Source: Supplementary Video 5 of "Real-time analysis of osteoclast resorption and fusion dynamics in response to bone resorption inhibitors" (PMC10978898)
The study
The authors film human osteoclasts, differentiated from blood CD14+ monocytes, on bovine cortical bone slices, and test what inhibiting the collagen-degrading enzyme cathepsin K does to their behaviour. T06 (tanshinone IIA sulfonate) blocks only its collagenase activity (IC50 about 245 nM); odanacatib (ODN) blocks its active site (IC50 about 15 nM).

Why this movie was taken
To follow individual osteoclasts and their neighbours on bone. Clips are listed as untreated control, T06 at 200, 300 and 500 nM, and ODN at 15 nM; on-screen labels name the condition. Left panel: rhodamine-labelled bone surface collagen (red) merged with F-actin (green; SiR-actin in the live-imaging methods), overlap yellow; black marks where labelled collagen has been removed. Right panel: F-actin alone. The authors added arrows to mark cells of interest. Confocal, 10x objective; recordings lasted up to 72 h, one image every 7 or about 21 min. No clock or scale bar is visible in the frames seen.

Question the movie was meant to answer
How do osteoclasts on bone move and interact with one another, and does this differ between conditions?

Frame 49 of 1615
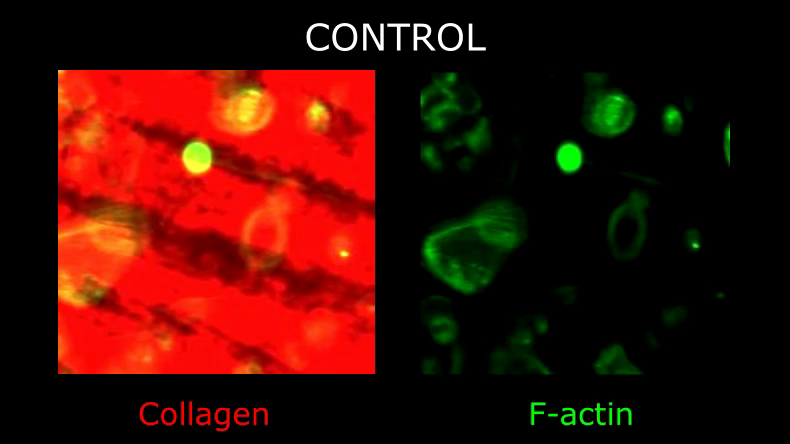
Human osteoclasts, large multinucleated cells formed by fusion of monocyte-derived precursors, are sitting on untreated bone with cathepsin K fully active. To resorb, an osteoclast packs podosomes into an F-actin ring that seals off the bone beneath it. Acid pumped across the ruffled border dissolves the mineral, and cathepsin K secreted there digests the exposed collagen. In other work, pits form when a cell resorbs in place, and trenches form when it keeps resorbing as it moves along. The clips that follow ask whether blocking cathepsin K's collagenase activity, or its whole active site, changes how these cells move and meet their neighbours.

The population is already mixed in state. One cell near the centre holds a closed oval actin ring with a short extension at one end, consistent with a sealing zone, and the ring spans intact collagen and the edge of a collagen-poor band. A much larger cell to its left has actin concentrated at its margin and in fibre-like arrays, so it is probably spread or migrating. A compact, intensely F-actin-positive round cell is probably a loosely attached precursor or a dying cell. The long, nearly parallel dark bands could be trenches, but their shared alignment also fits saw grooves; one frame cannot show active resorption.

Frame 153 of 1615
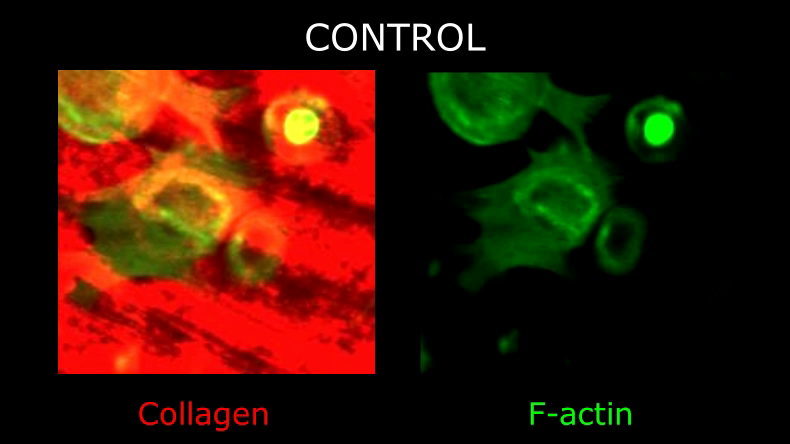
The large osteoclast has gone from spreading to resorbing. Early in the interval it assembles an F-actin ring inside its broad lamella, and labelled collagen that was intact at its original site then disappears. The ring later shifts toward its small neighbour, leaving the spread rear of the cell over the cleared patch. Cathepsin K has probably digested collagen as the sealing zone advanced, the start of a trench rather than a pit. This patch is new, so it cannot be a pre-existing groove.

The small ring-bearing cell stays nearly in place, and its ring remains separate despite close apposition, so proximity alone has not led to visible fusion. Above them, a large cell is joined to a spread actin-rich region by a broad bridge that narrows to a pointed extension. This could be one cell retracting, or transient contact or fusion.

The intensely F-actin-positive body now travels with a faint ringed cell, so it is probably attached to it or engulfed by it, rather than isolated as it first appeared.

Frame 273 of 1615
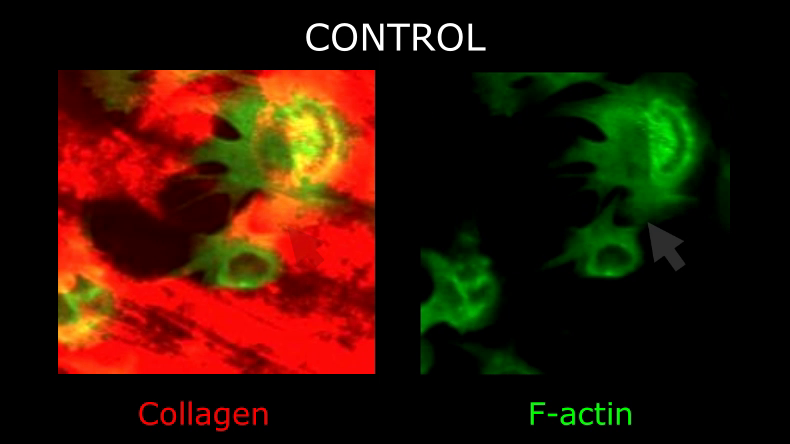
The large osteoclast is now resorbing while it travels, which makes the trench reading stronger. Its closed oval ring reorganises into a crescent with a bright arc at the advancing edge, over collagen that is still labelled. Labelled collagen has gone both from where the ring sat earlier and from a patch just behind the crescent. Sealing-zone actin is probably assembling at the front and disassembling behind, so acid and cathepsin K act on fresh bone. The rear peels off the cleared bone, drawing out tapered retraction fibres.

The small cell keeps its own ring and moves little. It overlaps the large cell early on, separates, then extends processes that meet the large cell's trailing strands, where the authors' arrow now points. This could precede fusion, but the two rings remain distinct and no merging is visible.

The large cell above has left the field separately, so its earlier bridge did not lead to visible fusion with this cell.

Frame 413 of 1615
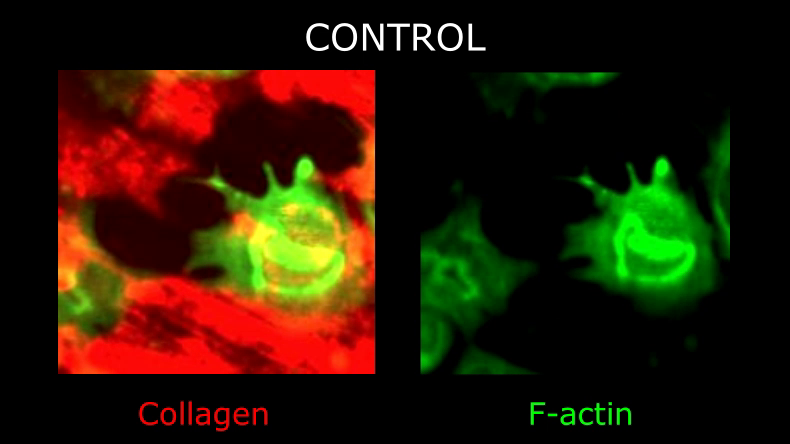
The small cell has probably fused with the large osteoclast, and the merged cell builds a new sealing zone rather than keeping either old one. Soon after the last note the small cell loses its actin ring and flattens into a faint sheet over the cleared bone, with only a brief, thin ring inside it. Strands join this sheet to the large cell, and a fresh ring assembles where the two meet while the large cell's crescent still stands at its far edge. That crescent then shrinks to a dense knot and disappears, leaving one actin-rich cell over both sites with a single growing ring. No small cell re-emerges. Membrane merger itself is not resolved, so the small cell slipping underneath or detaching remains possible.

The resorptive machinery turns through this replacement. The new ring lies nearer the former neighbour, then repolarises into an arc backed by a dense actin band and advances that way over labelled collagen. The bone under the old crescent is now cleared, so resorption continued up to the turn. Contact or fusion may have reset the polarity, and a ring forming at the junction fits that, but the frames show only that they coincide.

The rear then retracts, leaving short fibres, one bulb-tipped. Another neighbour briefly extends a process toward this cell, without visible merging.

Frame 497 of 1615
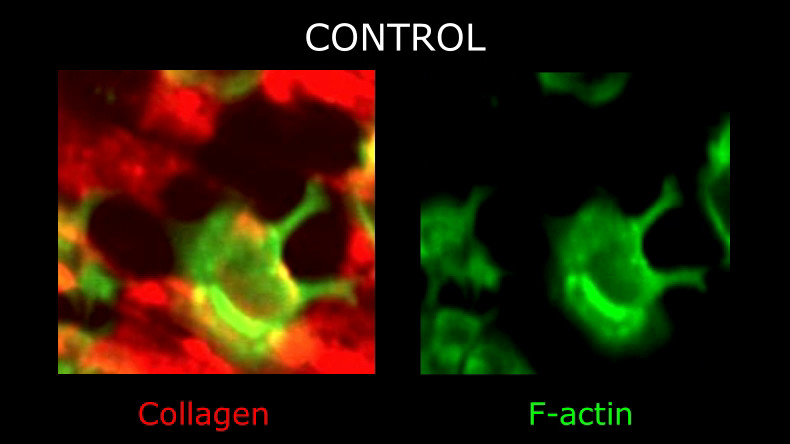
The osteoclast keeps resorbing in its new direction and is now leaving a trench. Its rounded ring first closes up, with the front arc and the dense actin band converging into one thick bar. This bar then curves into a crescent as it advances over collagen that was labelled earlier, with a fainter lamella ahead of it. Podosomes are probably turning over within the band, so the seal can move without resorption stopping. Bone that still carried label under the cell now lies bare behind it, while a small collagen remnant persists beneath the cell body.

The rear releases unevenly. The earlier fibres are absorbed, then the trailing edge is drawn into two thick tails around the cleared patch, probably held by remaining adhesions.

The neighbour extends a thin process that nearly meets or briefly touches this cell, then withdraws it, with no visible fusion. No small cell is uncovered as the large one departs, which weakens the idea that its former partner slipped underneath.

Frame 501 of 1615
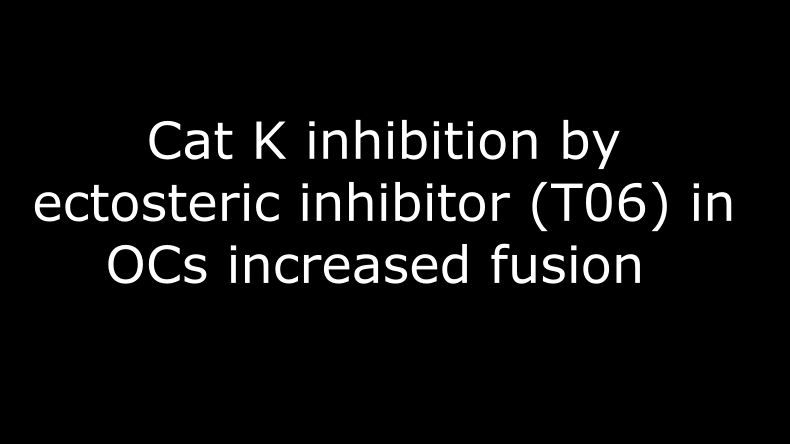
The control osteoclast is still in its migrating, resorbing state when its clip ends, with the actin crescent leading and both rear tails attached. Its probable fusion earlier shows that cells with active cathepsin K can fuse too, so the authors' statement that T06 increased fusion concerns how often it happens. One cell per condition can illustrate that claim but cannot establish it.

T06 is ectosteric: it binds away from the active site and blocks collagen breakdown while largely sparing cathepsin K's other proteolysis. Acid secretion should continue, so bone would still demineralise but labelled collagen should persist under the cells. In other work, cathepsin K inhibition favours pits over trenches, probably because undigested collagen hinders a sealing zone moving along the bone. Cells that stop trenching might spend longer spread or roaming and meet more partners, or might retain surface proteins that promote fusion; both are guesses. No treated cells are visible yet.

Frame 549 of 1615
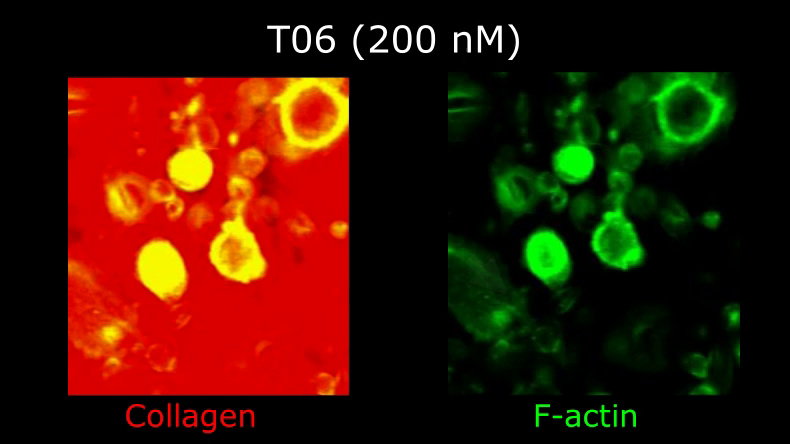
These are different osteoclasts, now exposed to 200 nM T06, and they form a crowded population of unfused or partly fused cells on mostly intact collagen. This dose is just below the roughly 240 nM that halves resorption by cultured osteoclasts, and far below the 2.7 µM reported for inhibiting collagen degradation itself (PMC12266958), so much resorption should remain possible. The lack of trenches therefore cannot yet be credited to the drug: these cells may simply not have resorbed here, and the saturated collagen signal could hide partial loss.

One large osteoclast at the edge of the field has built a closed, broad F-actin ring with a faint lamella outside it, consistent with a sealing zone. Collagen inside the ring is still labelled, as expected if resorption is just starting or demineralisation is outpacing collagen removal.

Near the centre, a compact cell with strong cortical actin extends a neck toward a chain of small round cells, probably mononuclear precursors. They are candidates for fusion, but contact is all this frame shows. Two other compact, actin-dense cells are probably rounded and poorly spread, while another cell lies broadly spread with weak actin.

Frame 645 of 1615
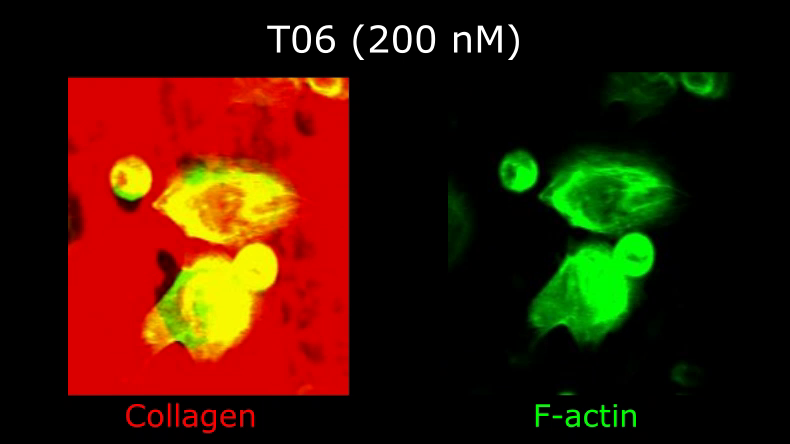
The large osteoclast at the lower edge has probably fused with its compact, actin-dense neighbour, and the merged cell occupies mainly the neighbour's position. The compact cell first creeps toward the osteoclast and uncovers a small cleared spot where it had sat, so it was already resorbing. It then spreads and builds a ring while the osteoclast, where the authors place their arrow, shrinks to a small body at its side and disappears. One larger cell with a single F-actin ring remains. Membrane merger is unresolved, so engulfment or overlap remains possible.

The ring then breaks into fibre-like arrays and repolarises into a dense actin mass, trailing a thin lamella with a concave, retracting edge. Collagen label is lost beneath this lamella, and the old spot lengthens into a patch beside it, so resorption continues at 200 nM T06, as expected at a dose that inhibits it only partly.

The upper osteoclast, probably the ringed cell seen earlier, spreads inward, rebuilds a ring, then elongates. A small rounded neighbour vanishes against it, perhaps by fusion, and the upper cell spreads over the cleared spot that neighbour left.

The central compact cell rounds up and loses its precursor chain, and now abuts the fused cell as a separate body. Another rounded cell sits beside a new cleared spot, so rounding need not mean inactivity.

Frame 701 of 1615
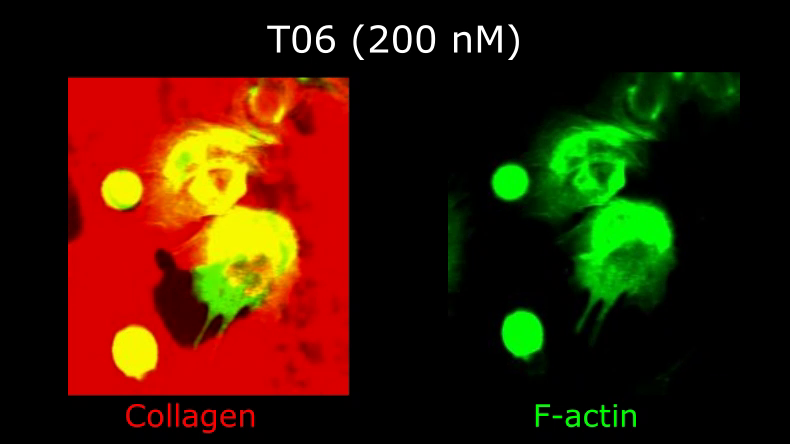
The lower osteoclast is resorbing while it moves, even with 200 nM T06 present. Its dense actin mass becomes a broad crescent on the side facing the upper osteoclast, while the thin rear draws into tapered retraction fibres. Withdrawal of this rear exposes a much larger collagen-free patch, the start of a short trench. Enough collagenase activity evidently remains, which fits a dose below the IC50.

The compact cell abutting it sinks into its outline, but this is not secure evidence of fusion: a similar actin-dense cell then appears on the opposite side and drifts across the cleared bone. The compact cell probably passed over or under the osteoclast, although a different cell arriving after fusion cannot be excluded.

The upper osteoclast shortens, scatters its actin into podosome-like clusters and extends a transient point. It then forms an arc and a small ring, probably reassembling adhesion machinery. The two osteoclasts now touch, but their actin structures remain separate.

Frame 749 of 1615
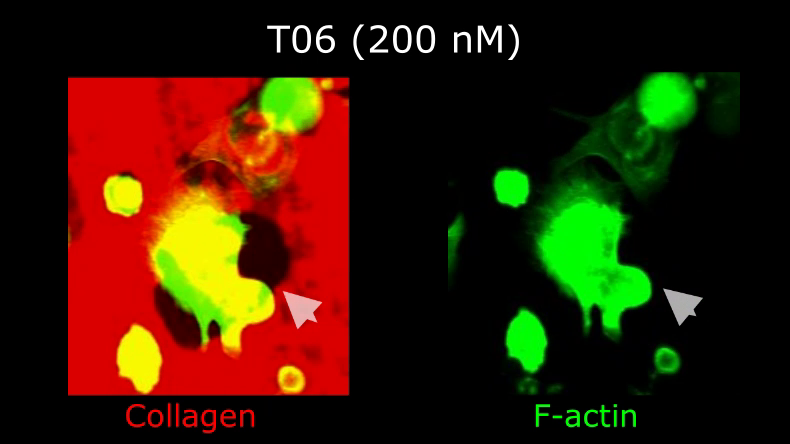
The two osteoclasts have probably fused, but at the lower cell's rear rather than across their first broad contact. The upper osteoclast gathers its actin into a dense band, withdraws its spread side, then crawls down its neighbour's flank to the rear, where a slit still separates their bodies. It then lets go above and stretches away, held only by an actin-rich bridge, before shortening into a lobe continuous with the lower cell. Prolonged contact therefore came well before any merging, suggesting that only certain membrane sites were competent to fuse. Membrane merger is unresolved, so tight adhesion or a retained fragment remains possible.

The lower osteoclast meanwhile turns away from its earlier course, spreading a fringed lamella over labelled collagen. Its move uncovers a second cleared patch where its crescent had sat over labelled bone, so collagenolysis continued at 200 nM T06. A faint ringed osteoclast now reaches this lamella, with contact but no visible fusion.

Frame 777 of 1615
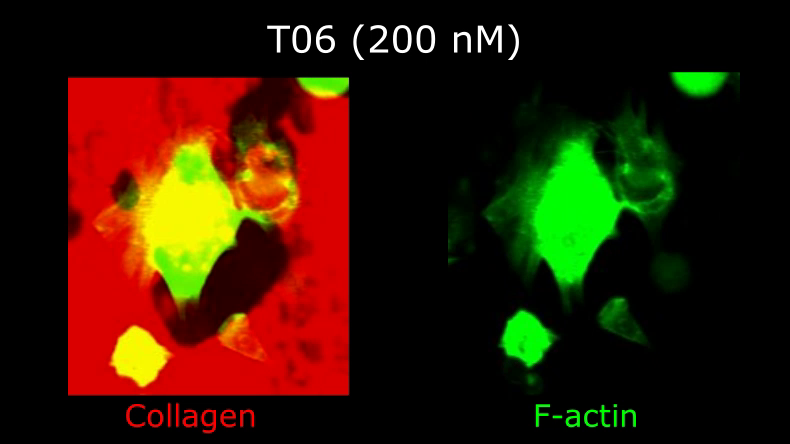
The fusion at the lower cell's rear now looks more secure: the lobe is drawn into the cell body soon after the last note, leaving one thin tail, and no separate cell emerges. Its withdrawal joins the two cleared patches into one continuous trench-like area, so collagenolysis at 200 nM T06 has been extensive.

The enlarged osteoclast then elongates toward the faint ringed cell and presses along its flank. Their border stays sharp and the ring persists; finally a gap opens between them, leaving a narrow actin-rich bridge. This could be residual adhesion or a beginning fusion site, but merging is not shown. The ringed cell has moved too, leaving collagen-poor bone behind while its ring sits over labelled collagen, so it is probably resorbing as it travels. The bright round body it carried departs separately.

A compact rounded neighbour shrinks and vanishes, uncovering a cleared spot; it probably detached or died, though engulfment is possible. Several small round bodies gather only briefly at the large cell's rear.

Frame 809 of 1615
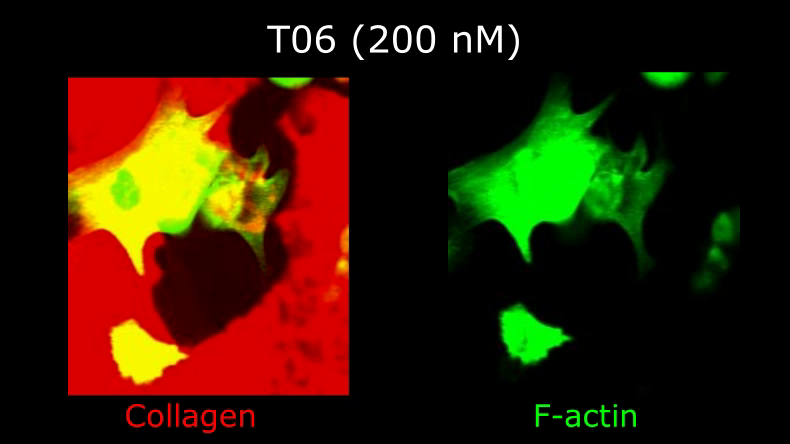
The enlarged osteoclast has left its cleared patch and is migrating away from the ringed cell, yet the two stay joined. Its rear tail retracts into a smooth, rounded edge, then pointed lamellae extend over intact collagen while another rear tail still holds on. The collagen-free oval now beneath it is an older spot it has spread over, so this crawl shows no new resorption.

The ringed cell dismantles its sealing-zone-like ring. The actin bridge between them continues into a bar along that ring, which straightens, then gives way to a small actin cluster pressed against the larger cell. Collagen formerly under the ring is now patchy, and a bare strip links its trench to the large patch, so it probably resorbed before disassembly. The contact broadens, but the F-actin step between them stays sharp: fusion may be approaching, but is not shown.

A small cell, probably a precursor, crawls to the compact rounded cell, touches it and disappears; fusion, engulfment or departure could explain this.

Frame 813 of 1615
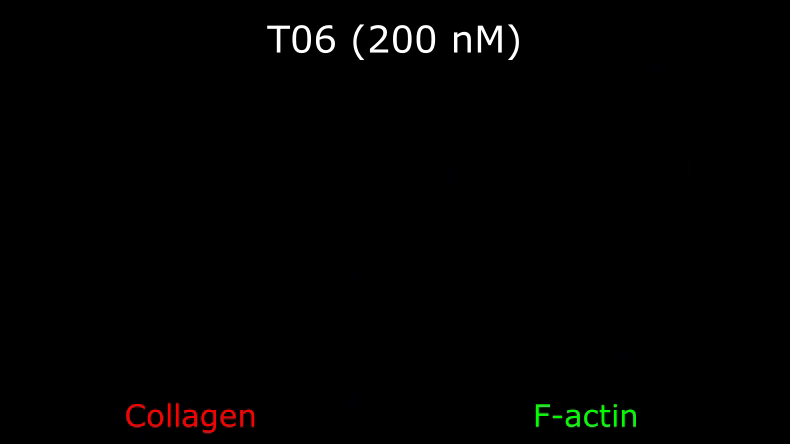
The enlarged osteoclast releases its last rear tail just before the 200 nM T06 clip ends, leaving a smooth, taut edge. Adhesions at the tail probably gave way and the cortex drew it in, perhaps under actomyosin tension. Images were taken minutes apart, so even an ordinary, gradual retraction could look this abrupt, and recoil cannot be told from steady withdrawal. The formerly ringed cell stays pressed against it with its actin still disorganised, and a narrow dark slit remains along part of their border. They are therefore best read as two touching cells, with fusion unresolved. The cleared bone barely changes. The following blank is the break between clips, not loss of cells or collagen.

At this dose, these osteoclasts resorbed while moving, left a trench-like area and probably fused at least once. That fits incomplete inhibition of resorption, and shows that probable fusion and trenching can occur in the same cell. Whether T06 makes fusion more frequent needs counts across many cells.

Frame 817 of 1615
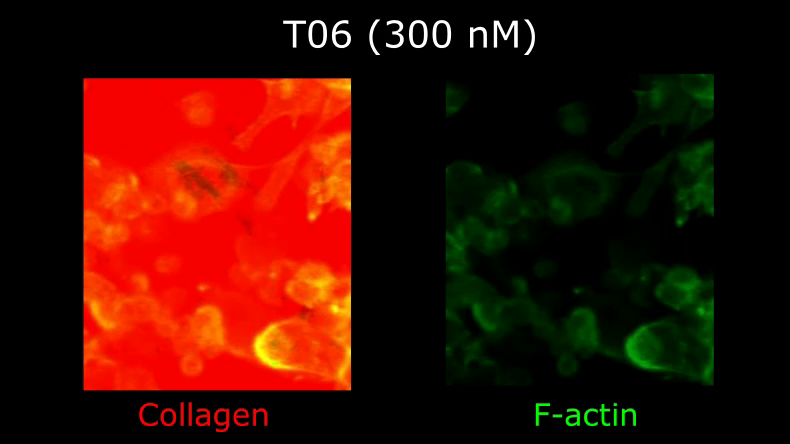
These are new osteoclasts, now in 300 nM T06, and a single frame gives their state but not their behaviour. This dose lies just above the concentration that halves resorption by cultured osteoclasts. On a simple one-site curve, resorption would fall by about 55%, against 45% at 200 nM, so a sharp change in behaviour between the two clips is not expected. That figure describes the cells' resorption, not the fraction of cathepsin K blocked: T06's reported IC50 for collagen degradation itself is about ten times higher (PMC12266958).

The large osteoclast at the lower edge is already polarised: dense F-actin forms a crescent on its side facing open, labelled bone, as in the earlier trenching cells. Only a faint darkening lies just behind the arc, so resorption may be starting, or collagen removal may be slowed.

Above, a spread cell with a weak, ring-like actin outline covers streaky, incomplete collagen loss, which could be partial digestion or a surface scratch. A thin process links it to an elongated neighbour. Many small rounded cells, probably precursors, crowd nearby as possible fusion partners, but no fusion is shown yet.

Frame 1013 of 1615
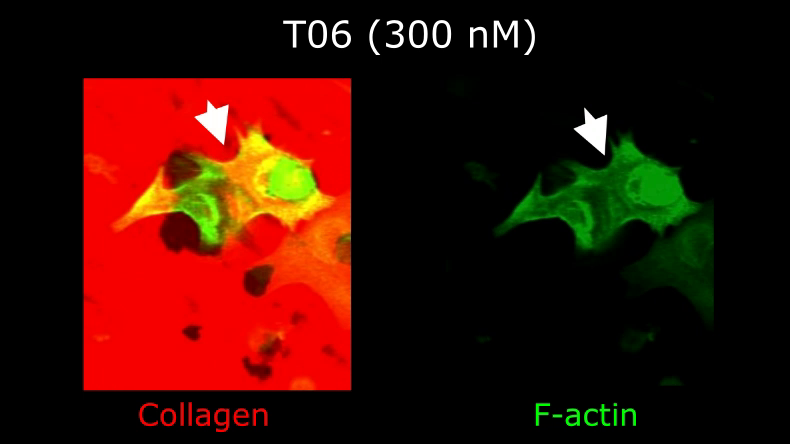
Osteoclasts in 300 nM T06 are resorbing in discrete places and probably fusing between bouts. The upper cell closed its faint ring into a sharp oval and cleared the collagen inside without moving, so the earlier streaky loss was probably the start of a pit. The ring then broke into concentric arcs as the cell spread, and an actin-dense elongated cell from below stretched up to meet it. Soon a single continuous cell covered both positions, with a new ring beside the old pit, so these two probably fused.

The elongated cell had itself been bridged to a side neighbour, where the authors place their first arrow, but a separate ringed body persists beside it and merging there is not visible. Their later arrows mark the upper cell's two joins.

The neighbour on the other side spread, built its own ring and joined this cell through a broad actin-rich sheet. By now the sheet lacks a visible border, suggesting a second fusion, although two separate actin structures persist and membrane merger is unresolved.

The cell's shift exposes a second cleared area below the first pit. This stop-and-relocate pattern resembles pit-mode resorption, but one cell cannot assign it to T06, and collagen removal clearly continues.

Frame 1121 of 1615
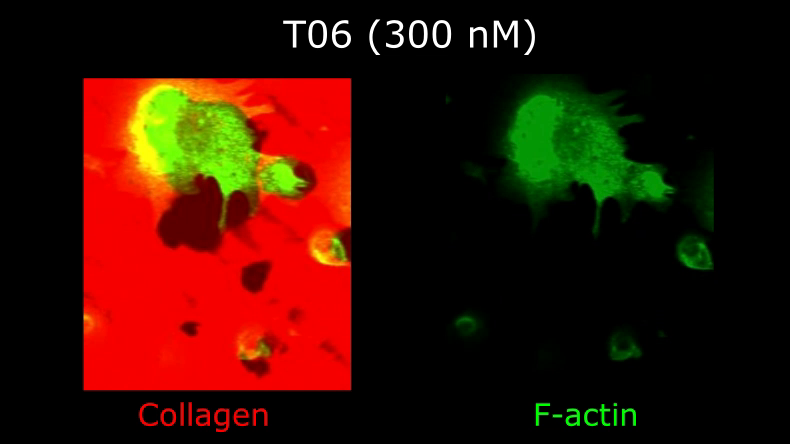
The probably fused osteoclast has switched from stationary resorption to crescent-led movement. Its main actin structure first becomes a dense core inside concentric arcs, then these bands gather on the side away from the old pits. There they consolidate into a thick crescent that gradually swings sideways, with fine podosome-like puncta behind it. The rear retracts into tapered fibres, exposing cleared bone well beyond the second pit. Sealing-zone actin has probably been rebuilt in a polarised form, so the earlier pit-mode reading described only a phase.

The joined neighbour contracts to a compact lobe that keeps its own actin ring for most of the interval. The ring then collapses into a ragged cluster drawn toward the main body, uncovering cleared collagen on its outer side. One fused cell can run two resorption sites, and the persistent broad neck favours that, but two tightly attached cells remain possible.

Lower down, a small cell spreads, retracts and forms a ring beside cleared spots. Collagenolysis clearly persists at 300 nM T06.

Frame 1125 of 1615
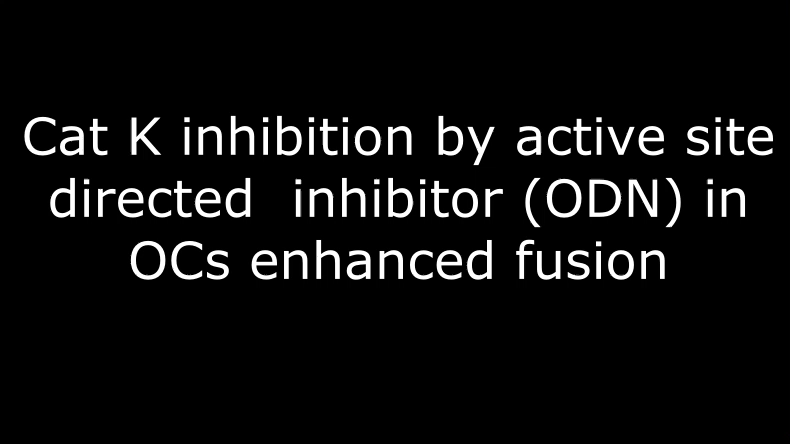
No osteoclast behaviour is added here: the 300 nM T06 clip ends with the large cell still led by its actin crescent and its lobe attached by a broad neck, so the second fusion stays unresolved. The authors now state that odanacatib, too, enhances fusion.

Odanacatib is known to bind reversibly to cathepsin K's catalytic cysteine, so it blocks cleavage of all its substrates, whereas T06 largely spares non-collagen cleavage. If both drugs raise fusion, the simplest shared cause is impaired collagen breakdown, perhaps because undigested collagen changes how the cells adhere and move. Loss of other cathepsin K cleavages would then not be needed, although this remains a guess.

At 15 nM, the dose is about the one that halves resorption by cultured osteoclasts and well below the 0.21 µM reported for collagen degradation itself (PMC12266958), so some collagen clearance is still expected. Probable fusion also occurred in the untreated clip, so seeing it under odanacatib would illustrate the claim without showing an increase.

